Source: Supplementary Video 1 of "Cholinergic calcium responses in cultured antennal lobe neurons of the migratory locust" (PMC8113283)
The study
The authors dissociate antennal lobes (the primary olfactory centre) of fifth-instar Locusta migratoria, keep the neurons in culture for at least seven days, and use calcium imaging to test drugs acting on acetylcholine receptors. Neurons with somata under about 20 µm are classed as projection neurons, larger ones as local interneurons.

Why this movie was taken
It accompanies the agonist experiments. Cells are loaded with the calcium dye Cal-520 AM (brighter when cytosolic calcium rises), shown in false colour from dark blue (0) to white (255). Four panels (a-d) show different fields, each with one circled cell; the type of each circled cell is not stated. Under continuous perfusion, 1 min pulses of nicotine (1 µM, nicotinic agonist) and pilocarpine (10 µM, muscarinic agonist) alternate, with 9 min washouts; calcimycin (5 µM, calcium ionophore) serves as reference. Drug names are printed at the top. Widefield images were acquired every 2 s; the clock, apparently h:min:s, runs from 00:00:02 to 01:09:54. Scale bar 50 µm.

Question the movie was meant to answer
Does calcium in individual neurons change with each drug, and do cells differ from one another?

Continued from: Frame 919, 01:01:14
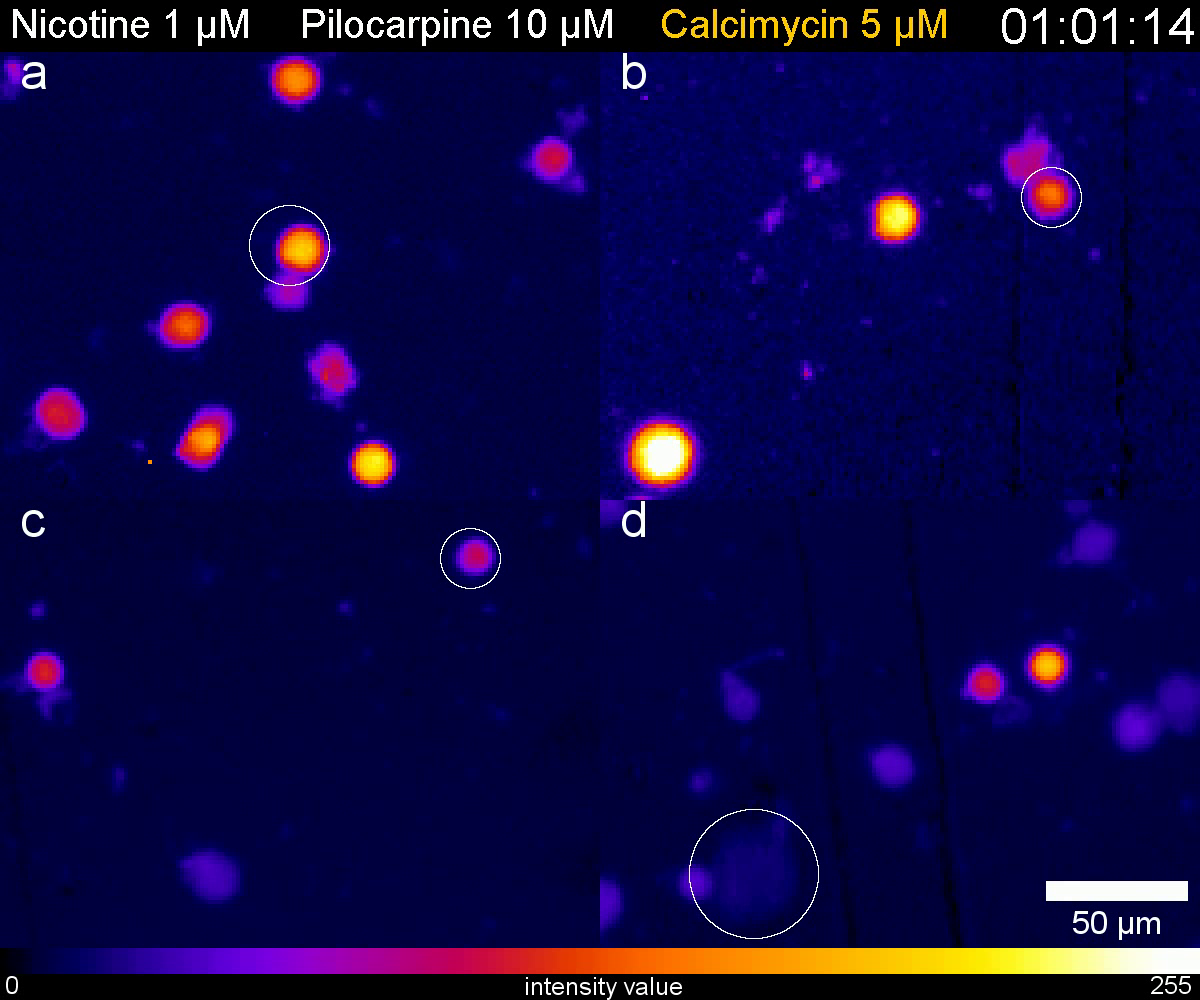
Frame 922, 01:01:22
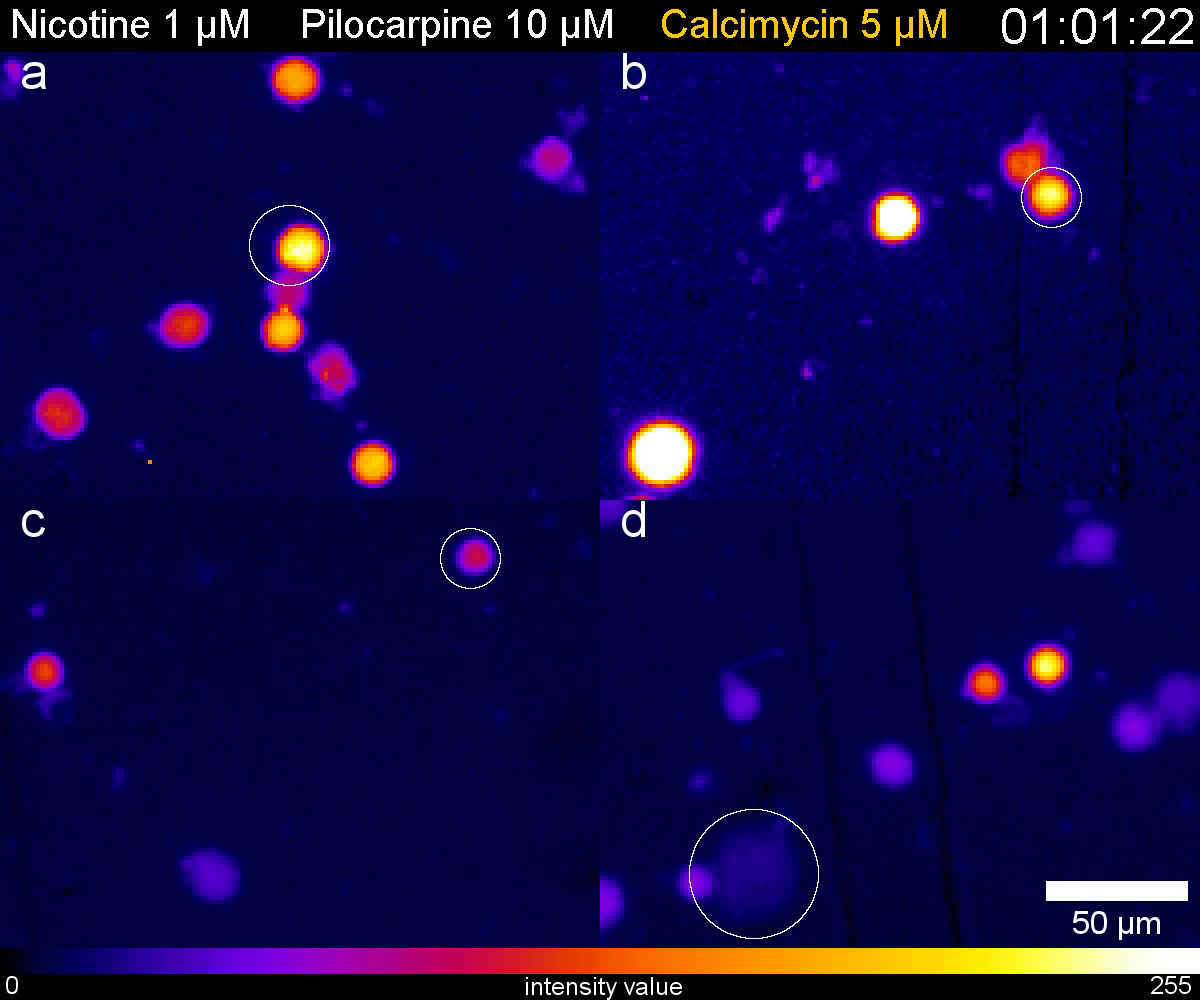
Calcimycin's calcium load is still spreading through the neurons, but over these eight seconds they are at different stages. In a, Cal-520 climbs further in the circled soma, in the small body just below it and in the cell at the top edge, while the elongated neighbour and two round cells already dim. Those cells probably took up calcium earlier and are now extruding or buffering it, or have exhausted a first release from stores. Falls and rises side by side rule out a shared optical drift.

In b, the circled soma brightens strongly and both rounded bodies reach the top of the scale, so their further rise can no longer be read. The irregular body touching the circled soma brightens further, as expected of a living cell.

In d, the large soma and several neighbours brighten faintly together, and the active pair gains more, which fits later drug arrival. The neurons in c have barely begun to change.

The elongated body noted in a is gone and a bright round cell now lies below the circled pair, so it was probably a loose cell smeared by motion.

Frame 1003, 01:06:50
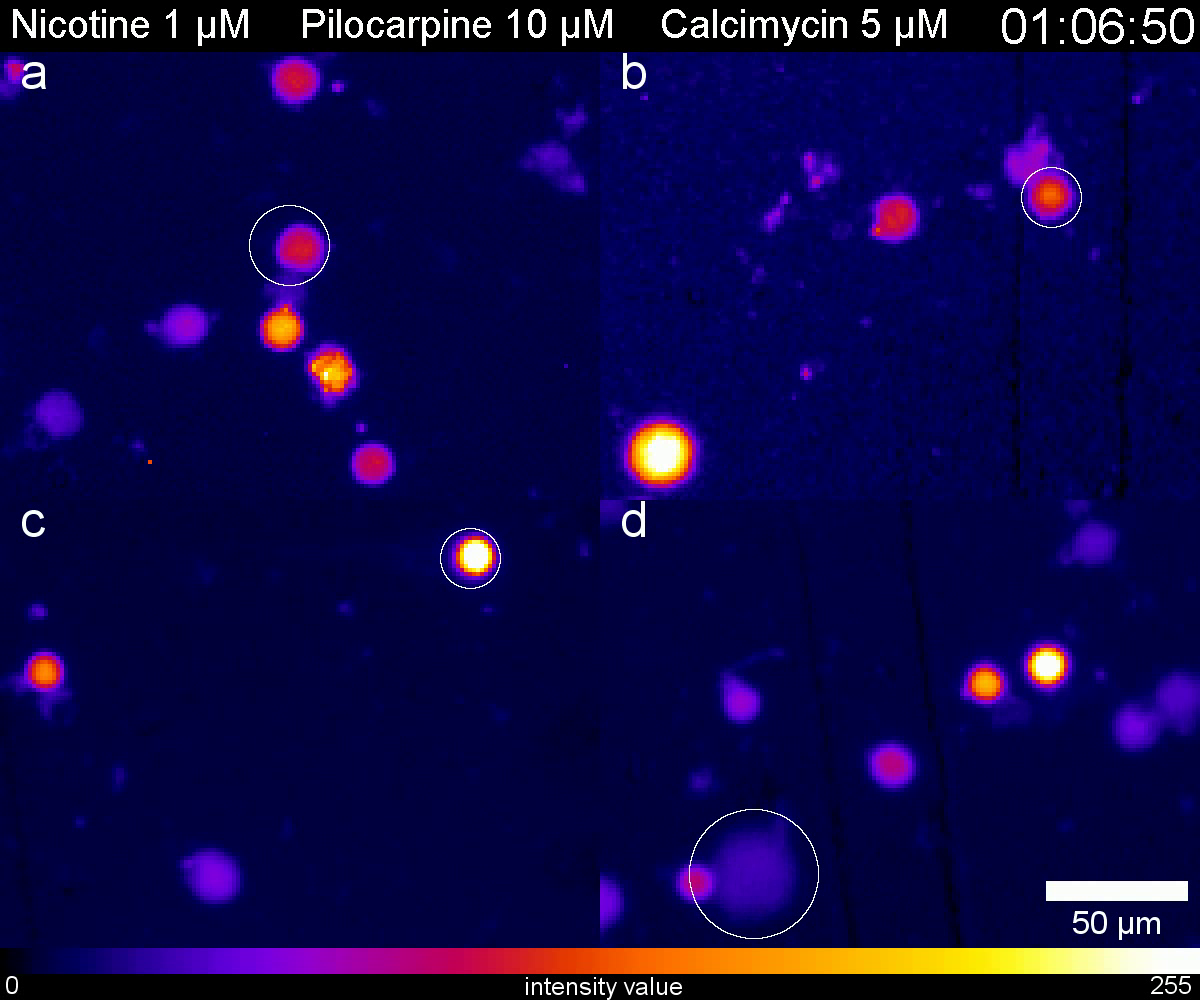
The neurons in c and d now take their own calcimycin load, and across all fields they differ in whether they can clear it. By 01:02:18, with the ionophore no longer marked, Cal-520 has risen in d's large soma, pear-shaped neuron and right-hand cluster, and in c's lower cell. Most are much dimmer by 01:03:14, so pumps and exchangers probably still work, but recovery is incomplete. d's large soma settles by about 01:04:10 on a plateau at more than twice its pre-ionophore signal, as if residual leak balanced extrusion, and the pear-shaped neuron and c's lower cell also stay raised. The circled somata in a and b decline more slowly.

Other cells do not recover. c's circled neuron nears the top of the scale by 01:03:14 and stays there, as does d's right-hand paired cell; both were active beforehand, so persistent entry, retained ionophore or failing extrusion could each contribute. d's central round neuron rises with its neighbours by 01:01:40, dips, and then fluctuates, with a second peak near 01:05:06; it was already unsteady before the ionophore. b's largest rounded body dips and rebounds, suggesting renewed calcium entry or release.

a's irregular body rises slowly over about five minutes and becomes bright and granular; it may be a stressed cell with dye in compartments that calcium reaches late.

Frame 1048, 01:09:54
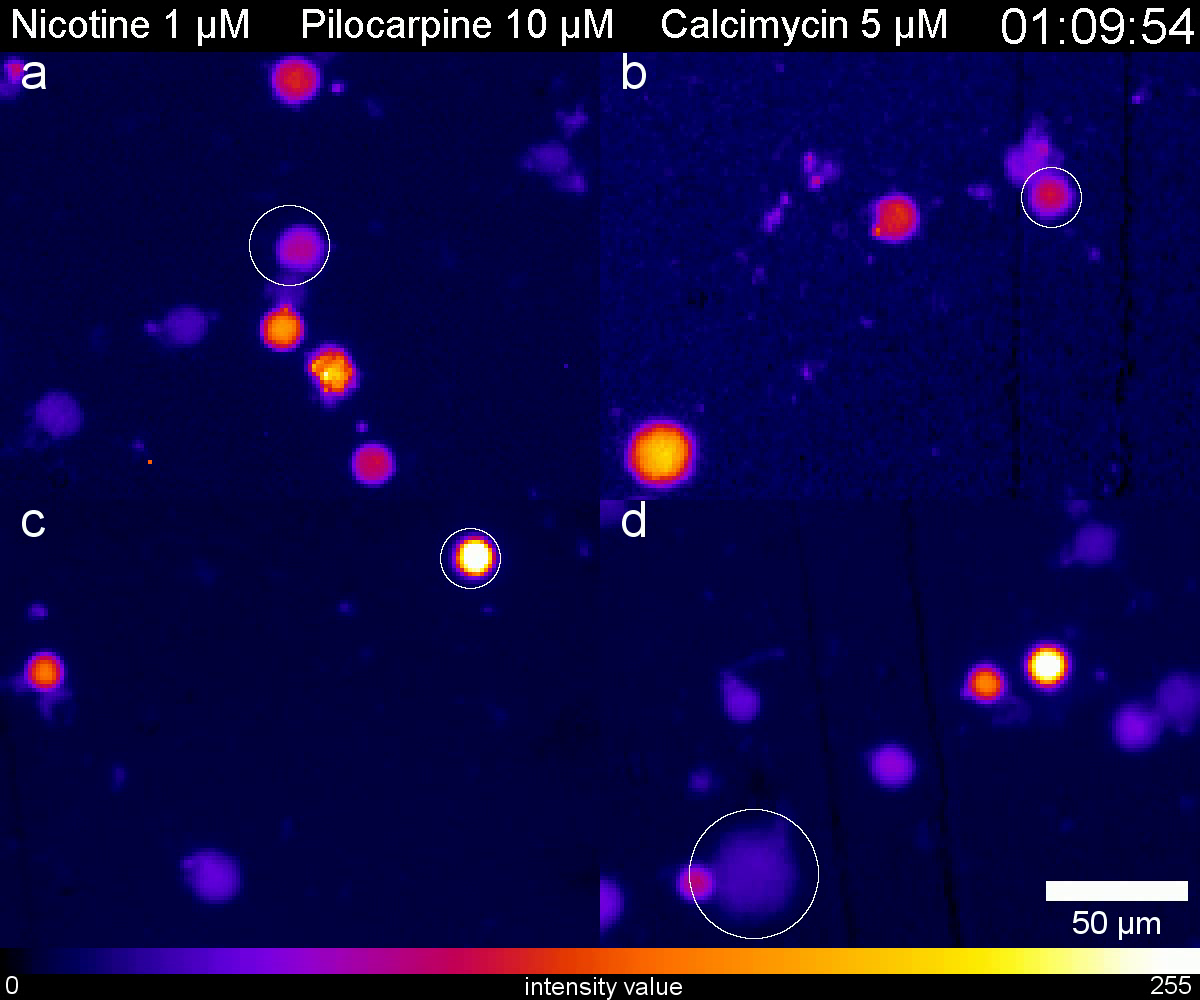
The neurons finish in two states: some keep clearing their calcimycin load, while others hold high or fluctuating calcium almost eight minutes after the ionophore cue ended. Cal-520 falls in a's and b's circled somata, and d's large soma declines only slowly, still at about twice its pre-ionophore signal. Pumps and exchangers in these cells probably still outpace entry, but resting balance has not returned.

c's circled neuron and d's right-hand paired cell remain at the top of the scale, where further change is hidden. Failing extrusion or lasting membrane leak is likely, but death cannot be confirmed.

b's largest rounded body falls until about 01:07:46, rebounds, and declines again; the smaller one also dips and recovers. Because the circled soma beside them keeps dimming, this is not optical drift. d's central round neuron similarly dims, brightens around 01:08:50 and dims. Renewed entry or store release could drive these swings.

Overall, individual neurons respond differently to nicotine and pilocarpine. Spontaneous activity blurs some uncircled cells, notably d's small pair and c's clustered neuron; c's circled cell also fluctuates, but rises most with each drug.

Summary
Acetylcholine receptors can raise calcium in these isolated locust neurons by two routes. Nicotinic channels probably depolarize the cell and admit calcium quickly. Muscarinic receptors probably signal through G proteins to stores or excitability. The movie shows calcium, not these steps.

The circled cells stay near rest for the first eleven minutes, apart from a brief spontaneous rise in c near 01:30. Nicotine, marked from about 11:06, 31:06 and 51:06, evokes rises that mostly clear within minutes. Pilocarpine, marked from 21:06 and 41:06, acts on a different mix of cells, and some peak after the cue has gone. Meanwhile, several uncircled cells fluctuate without a marked drug, even before the first pulse.

From 01:01:06 calcimycin raises calcium in most neurons, including weak agonist responders, so dye failure cannot explain their weak answers. By 01:09:54 the circled somata in a and b have dimmed and d's large soma has fallen to about twice its earlier signal, but c's circled neuron remains saturated, suggesting that calcium removal has failed or leak persists.

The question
The movie answers largely yes: calcium changes with each drug, and cells clearly differ. The circled cell in a rises with all three nicotine pulses and neither pilocarpine pulse, while the elongated cell beside it rises with all five. The one in b favours pilocarpine but also makes a small rise with each nicotine pulse. In c the cell rises with all five pulses, each time more than in any uncued stretch before calcimycin, although smaller spontaneous rises such as 57:50 occur. In d the large soma responds to every nicotine pulse, most strongly at 51:30–51:46, and to the first pilocarpine pulse only. Calcimycin raises all four.

Four chosen cells, without antagonists or a vehicle pulse, cannot establish receptor identity or frequencies. In cockroach neurosecretory neurons, some nicotine-evoked calcium passes through receptors with mixed nicotinic and muscarinic pharmacology (PMC9504565), so agonists alone may not separate the routes. By size, d's soma (about 30 µm) fits a local interneuron and the other three (12–16 µm) fit projection neurons, but one large cell cannot link response type to class.

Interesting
1. Some isolated neurons fluctuate without a drug cue: d's small pair, out of step, and c's clustered cell. Both do so before the first pulse (02:10–08:15), so lingering drug is not needed; intrinsic firing or store oscillation could drive it. I am confident of the fluctuation, not its cause. Record drug-free for an hour, then add tetrodotoxin, calcium-free saline or a store-pump blocker.

2. These same cells, with c's circled neuron, finish bright after calcimycin, whereas many quieter cells recover at least partly. Prior activity may mark limited calcium clearance or early damage. Confidence is low: few cells, saturation, and a bright exception below a's circled pair. Compare prior activity with recovery using a ratiometric dye and a viability stain.

3. In d, the large soma loses its second pilocarpine response completely, yet its third nicotine response is more than twice the size of the first two. A small body at its edge still answers the second pilocarpine pulse, so failed delivery is unlikely. It also clears that nicotine load faster than a pilocarpine response of equal height. Muscarinic desensitization or unfilled stores could explain the loss, and raised excitability the growth. Confidence is high for the difference and low for the mechanism. Vary pulse intervals, deplete stores, and block muscarinic receptors.

